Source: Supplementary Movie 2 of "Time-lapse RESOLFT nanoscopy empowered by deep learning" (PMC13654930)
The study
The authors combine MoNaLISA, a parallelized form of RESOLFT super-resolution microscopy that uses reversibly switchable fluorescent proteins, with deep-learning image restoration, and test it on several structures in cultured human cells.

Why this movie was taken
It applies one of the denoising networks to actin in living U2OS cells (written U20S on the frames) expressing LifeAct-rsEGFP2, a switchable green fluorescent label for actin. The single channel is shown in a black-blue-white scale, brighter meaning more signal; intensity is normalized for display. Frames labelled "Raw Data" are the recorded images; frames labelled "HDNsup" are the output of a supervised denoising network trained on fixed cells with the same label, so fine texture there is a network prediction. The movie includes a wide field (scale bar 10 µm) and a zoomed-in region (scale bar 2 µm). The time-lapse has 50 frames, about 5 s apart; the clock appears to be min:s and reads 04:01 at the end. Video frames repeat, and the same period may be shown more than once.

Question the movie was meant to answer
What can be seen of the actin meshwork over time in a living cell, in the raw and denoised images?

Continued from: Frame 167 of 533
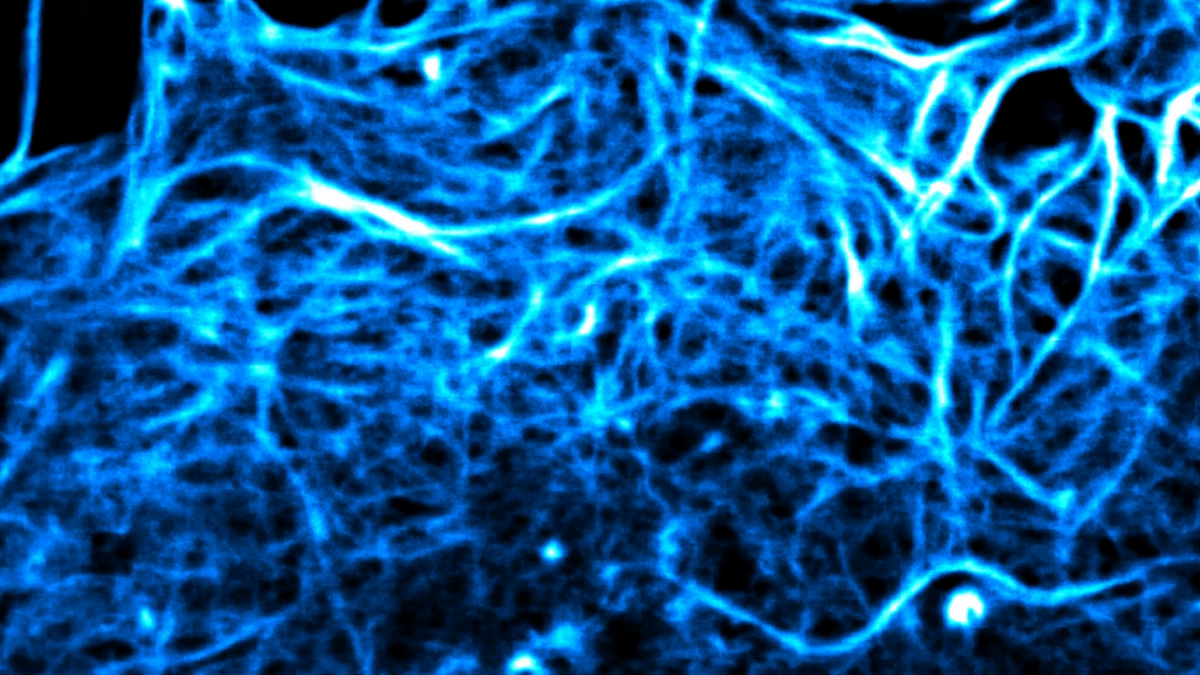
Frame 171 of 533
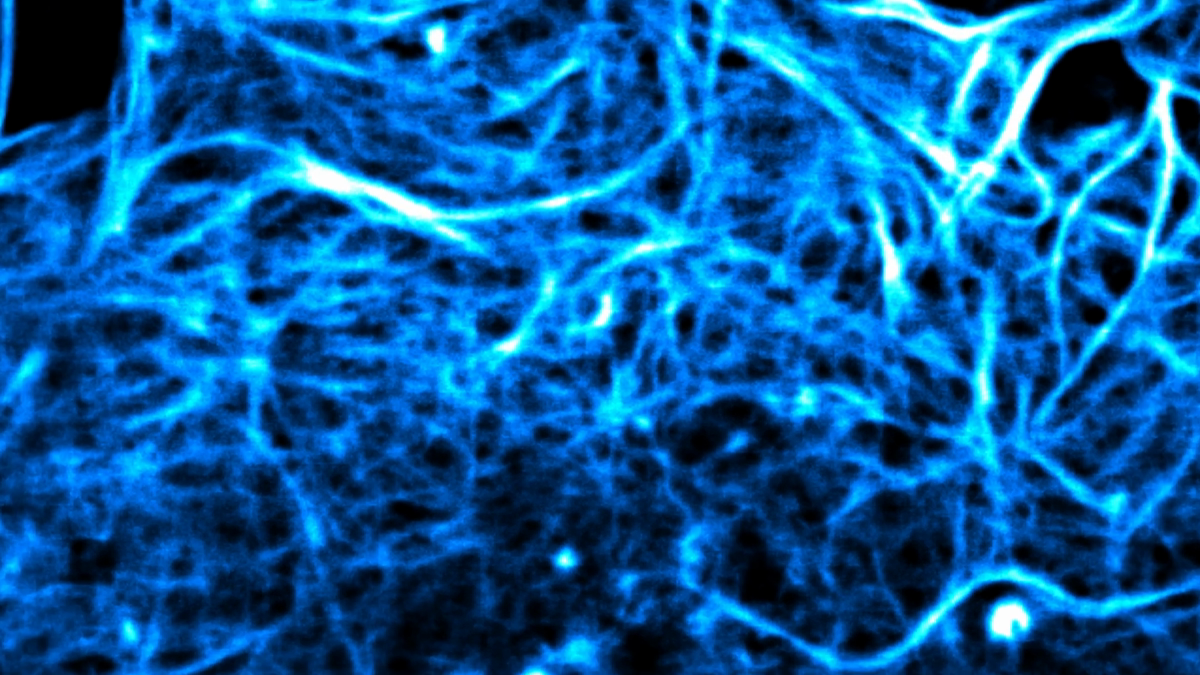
The actin has not remodelled: nodes, bundle crossings and gaps keep their arrangement as the view enlarges, so this is still effectively one moment and gives no turnover or contraction rates.

The closer view does add something about the long bundle sweeping through the cortex on the side away from the small opening. It is brightest along a short middle stretch where strands run side by side, then separate and taper. Overlapping filaments alone could raise LifeAct signal there, so brightness need not mean stronger contraction. The bundle also follows a smooth S-shaped course. A free cable under tension would straighten, so the bundle is probably either slack or held sideways by the surrounding mesh.

A narrow actin-poor strip separates the notched bright spot from the meandering bundle arching around it. That makes direct attachment less likely than I suggested, although an unlabelled object or a dim link could still bridge them.

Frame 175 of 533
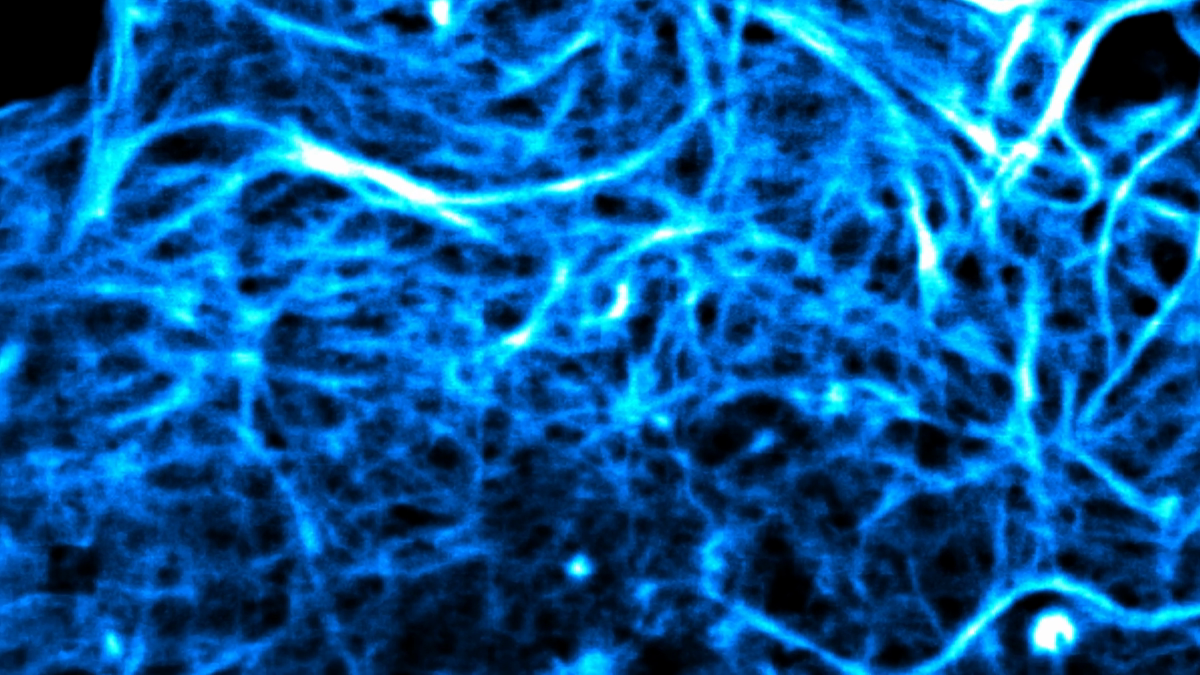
The actin has not visibly remodelled: nodes, crossings and rounded gaps keep their relative positions as the view enlarges, so turnover and contraction still cannot be measured.

The two bundles leaving the bright node beside the opening do appear to reconverge. The bowed, thinner one fades toward the lower part of the longer one, with the rounded gaps between them. If they join there, they form a closed frame that could share load, but they may only overlap. My "nearly straight" for the longer bundle was too firm, because it bends where a side strand meets it, as a taut bundle would if pulled sideways.

Near the border-cable crossing, a short, dense bundle frays into the mesh at its lower end. That shape would suit filaments gathered at one end and spreading into the cortex, although a membrane fold seen edge-on could look similar.

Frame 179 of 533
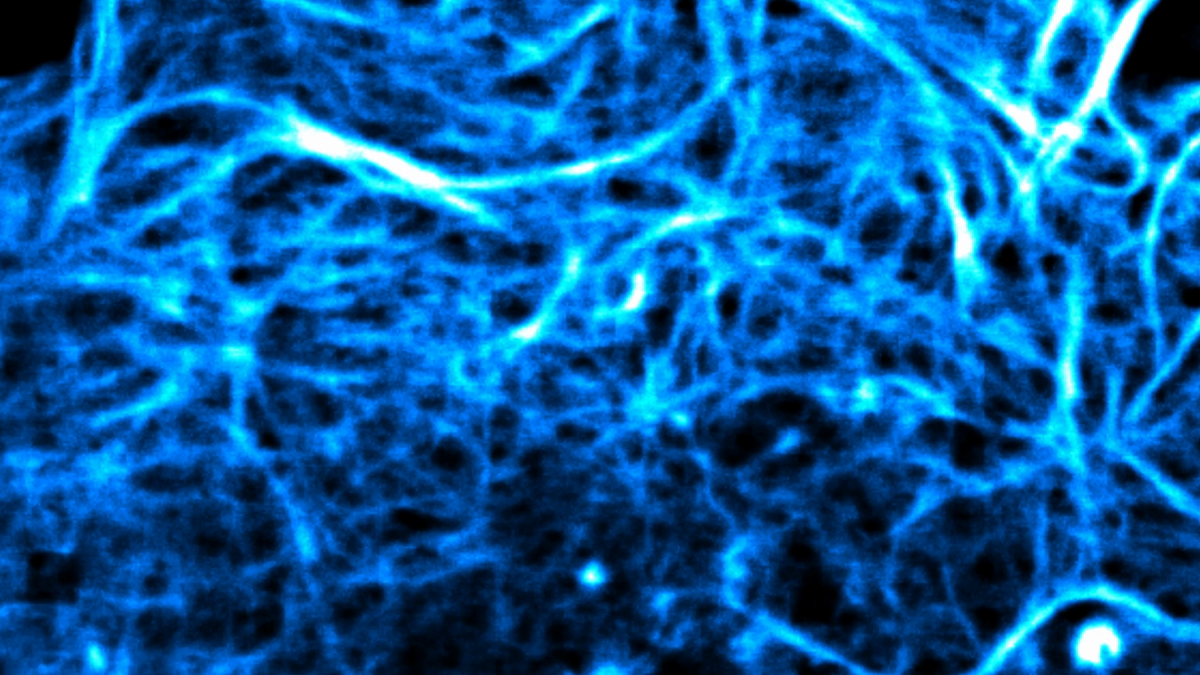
The actin has not remodelled: the hubs, strands and gaps keep their arrangement as the view enlarges, so this still gives no turnover or contraction rates.

The closer view does refine the second meeting point of strands in the lower-left cell's cortex, which I treated as one. It looks like two neighbouring hubs with only dim signal between them. One is the flared, triangular base of a short, thick bundle, where side strands join at several angles. At the other, thinner strands converge, including the long one from the border node. Such a triangular flare is expected where strands pull a crosslinked hub in different directions, but branched nucleation or simple overlap could also produce it. Whether force passes from border to cortex would therefore depend partly on that faint bridge, which the denoising network may have over- or under-drawn. Time-lapse motion could test this: mechanically coupled hubs should tend to move together.

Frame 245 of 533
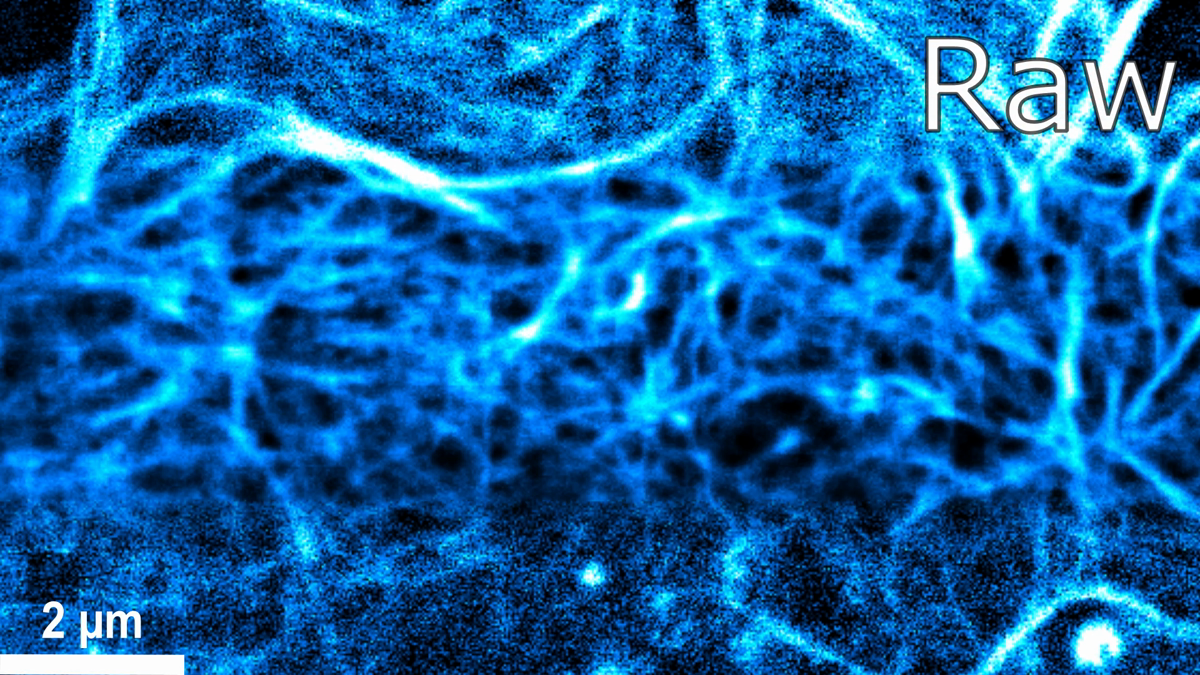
The actin has not remodelled: the same moment is being shown raw and denoised, with bundles, hubs and spots in the same places, so turnover and contraction still cannot be judged.

The comparison does show which parts of the lower-left cell's architecture rest on recorded signal. An aster-like focus, with arms of roughly 1.5-2 µm by the 2 µm bar, keeps its bright centre, one thick arm and a descending strand in the raw data. The wide view's 10 µm bar would make every length here nearly 30% longer. Such foci could form when myosin II gathers filaments or nucleators grow them outward; in HeLa cells, similar stars and asters depend mainly on Arp2/3 rather than myosin (PMC5316839). Only movement toward or away from the centre would help separate these. The meandering bundle and notched spot also survive. In the deeper, dimmer cortex, however, most small closed meshes sink into the grain, so their connectivity is a weaker basis for inferring load sharing.

The square-edged dark patch is also in the raw image, so if it is an artefact, it arose before denoising.

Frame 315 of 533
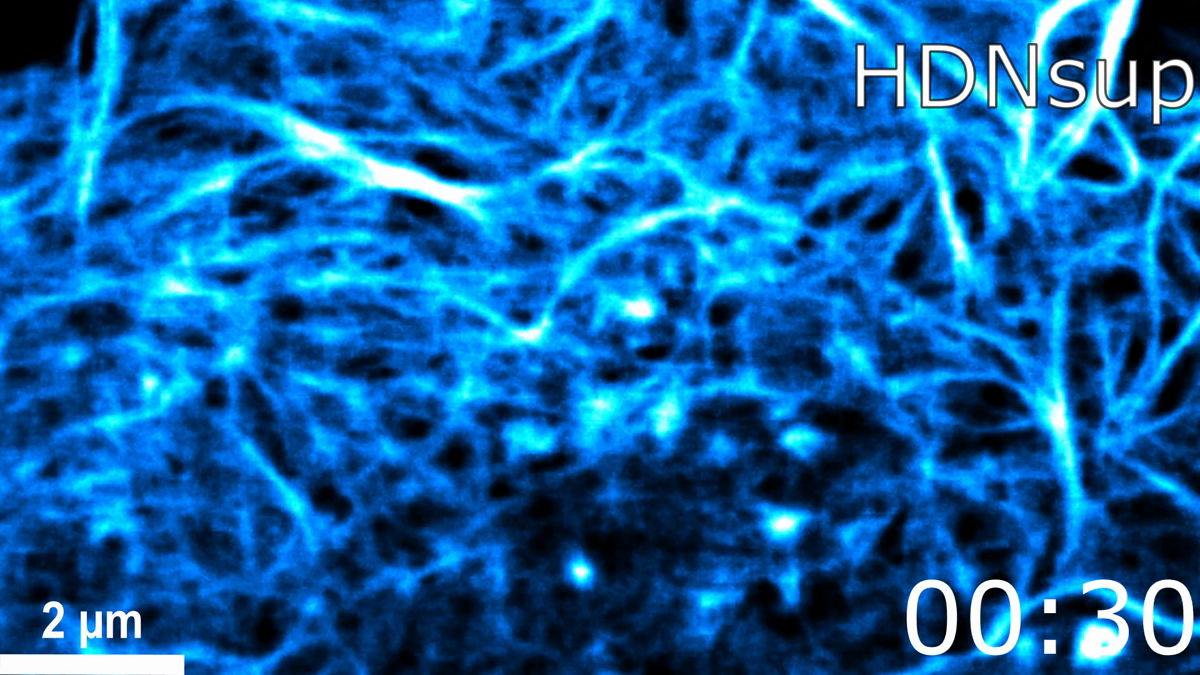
The lower-left cell's cortex is now visibly remodelling, and its largest single change comes first: when the clock has run about 4 s, the still gives way to an image as different from it as images normally become after about 30 s. Several deep actin patches are suddenly bright and the lower strands are rewoven. That step is too large for one ordinary 5 s interval, so the first image was probably recorded earlier or at a slightly different focus, and the patches' sudden appearance should not be read as assembly within 5 s.

After that the pace is steady. Actin patches of roughly 0.3-0.5 µm dot the dimmer cortex; two near the triangular hub are bright until about 00:14 and have dispersed by 00:30, while another persists. Such lifetimes would suit local Arp2/3-driven assembly and disassembly, perhaps at endocytic sites or vesicles, though loss from focus could look similar.

The hub sharpens into a bright node with strands converging on it, as gathering by myosin or bundling would produce. The S-shaped bundle keeps its bright middle but loses its smooth continuation on one side. Below it, strands form a bent bundle whose corner barely moves, suggesting an anchor. The aster's centre persists, but its arms are less distinct.

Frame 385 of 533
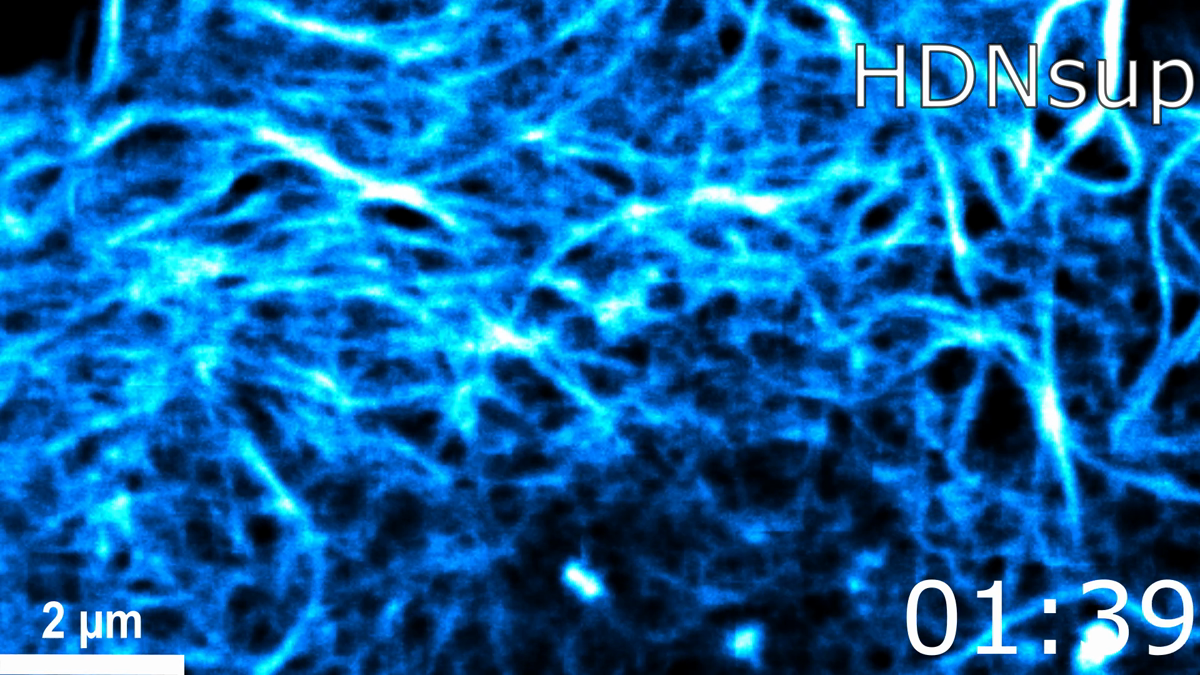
The lower-left cell's cortex keeps a few hubs while the strands between them are rebundled. Beside the triangular hub, separate strands draw together between about 00:53 and 01:16 into one curved bundle, and the actin-poor gaps beneath it widen. A side strand below the arch swings from oblique to nearly vertical, then past it, over about 35 s. Zippering by crosslinkers, myosin pulling, or both could do this.

Regions move differently. The hub stays within about 0.1-0.2 µm, while dense cortex around the aster drifts away from it at roughly 0.1-0.2 µm/min and carries the aster's centre along. The hub is therefore probably held in place beside a slow cortical flow.

At the free edge, the straight bundle running into the cell frays and loses its inner length between about 00:50 and 01:35, while the S-shaped bundle's end joins its remains. Severing or detachment from an anchor would fit.

The bent bundle's steep limb fades, but its former corner becomes a compact focus with radiating strands, so the anchor idea survives. Deep patches differ in lifetime: one fades between 00:34 and 00:44, a new one appears by 01:09 and is gone by about 01:34, and another persists and elongates, so it is probably a different structure, perhaps a vesicle coat.

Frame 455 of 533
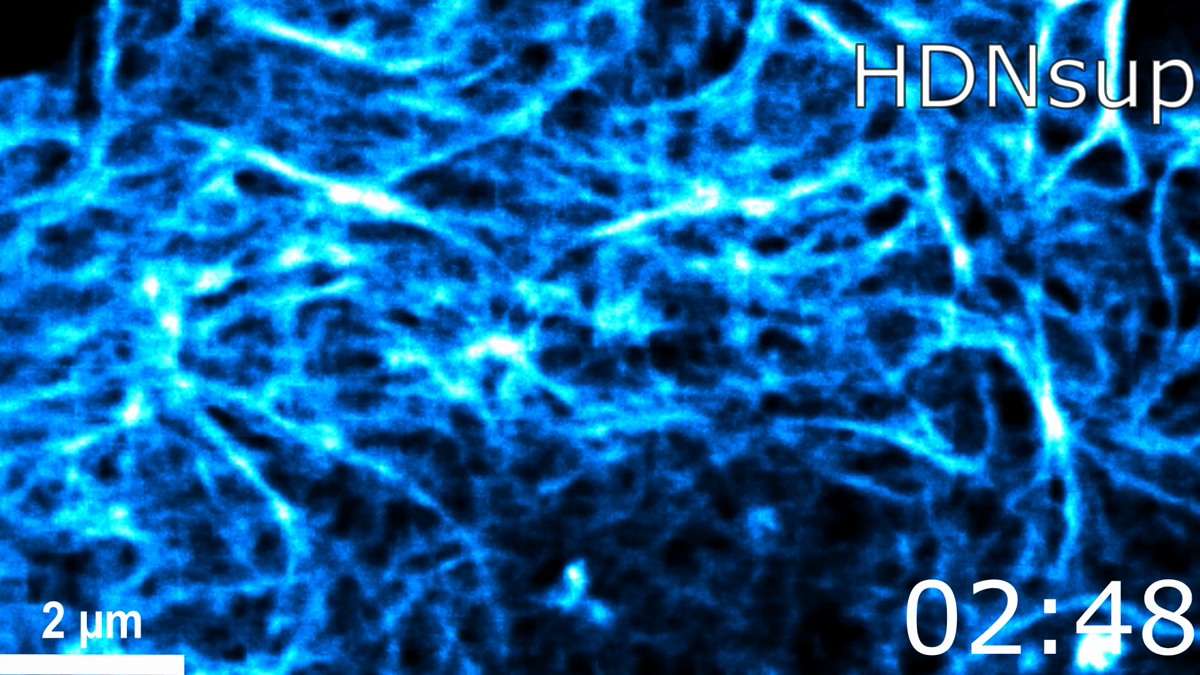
The lower-left cell's cortex concentrates actin at some sites while dissolving it at others. Just above the aster, a diffuse patch breaks up from about 02:02 and by 02:25 looks like a column of bright foci. Its lowest focus is the aster's own centre, which has drifted about 0.5 µm since 00:05, so the straight strands splaying from it are long-lived aster arms rather than a new array. The column's straight flank lies on a fixed line of the scan pattern and does not move with the cortex, so its outline is partly imposed by imaging. Local nucleation or myosin gathering could brighten the foci.

Beneath the curved bundle, a focus at the side strand's lower end, present by 01:54, lengthens into a straight strand from about 0.6 to 2.0 µm between 02:04 and 02:29, mostly at the tip pointing away from the hub. That is roughly 0.05 µm/s. Formin elongation could act this fast, but dim filaments bundling together would look alike.

The S-shaped bundle loses its arched end and its remainder straightens, consistent with rising tension or replacement of curved filaments. The focus at the old corner persists, although its arms keep changing. The long-lived deep patch turns, then dims into lobes; it may be a cluster dispersing.

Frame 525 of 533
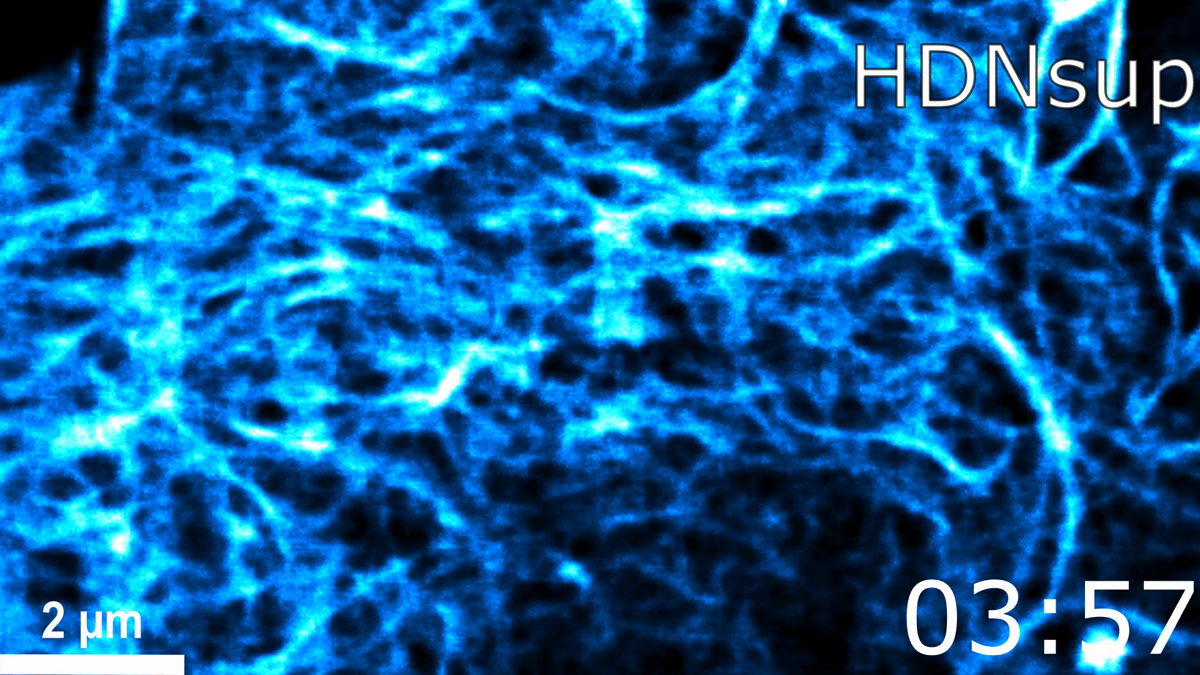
The lower-left cell's cortex keeps converting actin from one arrangement to another. In its central focus, filaments open around a hole roughly 0.3 µm wide by 03:10, the ring breaks between about 03:20 and 03:34, and by 03:45-03:57 a kinked bundle of about 1-1.5 µm remains. An actin-coated vesicle could leave or lose its coat this way, but crosslinking and myosin could also collapse an open mesh into a bundle.

Next to the triangular hub, the curved bundle loses its arched limb between about 03:00 and 03:20 and then runs as one smoother arc, consistent with a side pull being released. Near the border, actin lines a widening gap with an arc of nearly 3 µm, probably by bundling existing filaments. At the free edge, an actin-poor cleft now runs into the cell where the straight bundle stood, so the mesh has not refilled that site.

The column's foci blur and its splayed strands weaken. Another straight-sided patch, deeper in the cortex, keeps one edge fixed while the surrounding actin drifts and is as wide as the repeat of the scan pattern, so its block shape is an imaging effect; the column probably shares it. The deep patch first re-compacts, then fades by 03:57, so my cluster-dispersing reading was premature.

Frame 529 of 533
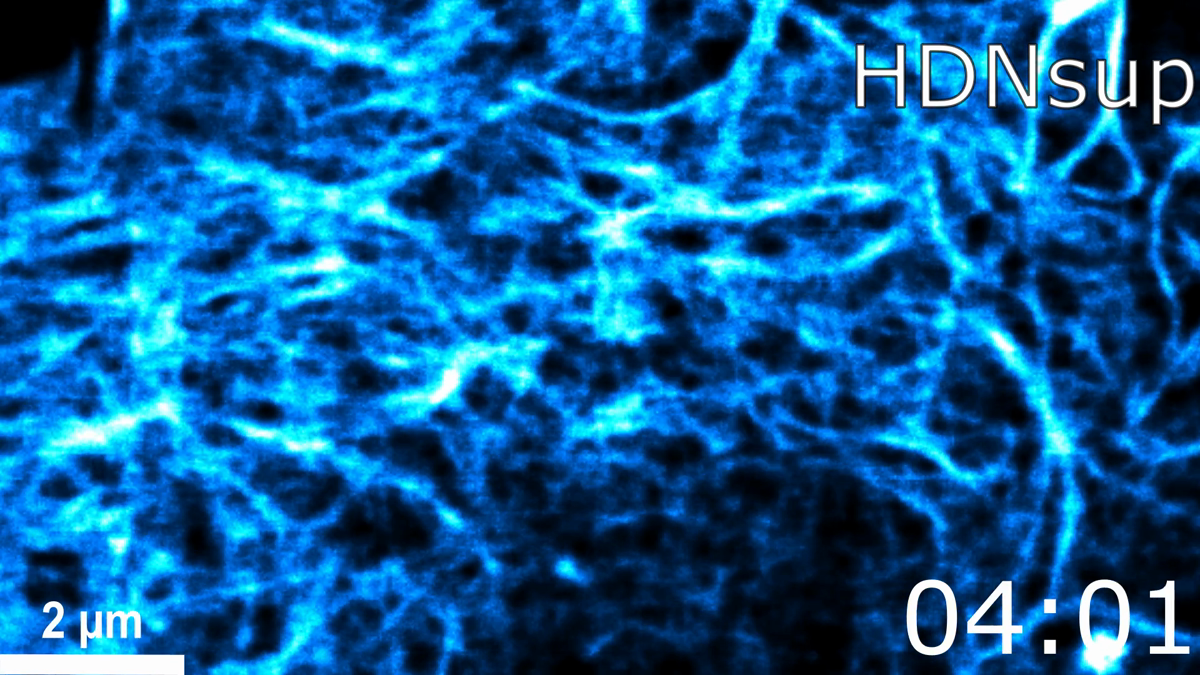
The lower-left cell's cortex changes in one step between recorded images: its actin is identical from 03:57 to 04:00, then differs at 04:01, so these differences arise within about 5 s. The step is no larger than earlier ones, so remodelling has neither stopped nor sped up. The curved bundle at the triangular hub holds its course, and so does the separate arc near the border, suggesting that both are anchored or well crosslinked. Below the hub's bright node, a faint companion strand becomes distinct and appears to meet the bundle, forming a narrow fork. Crosslinkers could be zippering the strands together, or the bundle could be splaying apart; one step cannot tell.

Dim strands now cross the gap beside the curved bundle. At its lower side, a hooked bundle loses most of its upturned tip, roughly 0.5 µm, through severing, depolymerization or movement out of focus. The kinked bundle in the central focus stays bright and varies no more than between earlier images, so it has not visibly loosened. With no later image, and fine strands partly predicted by the network, the thick bundles' persistence is firmer than these small changes.

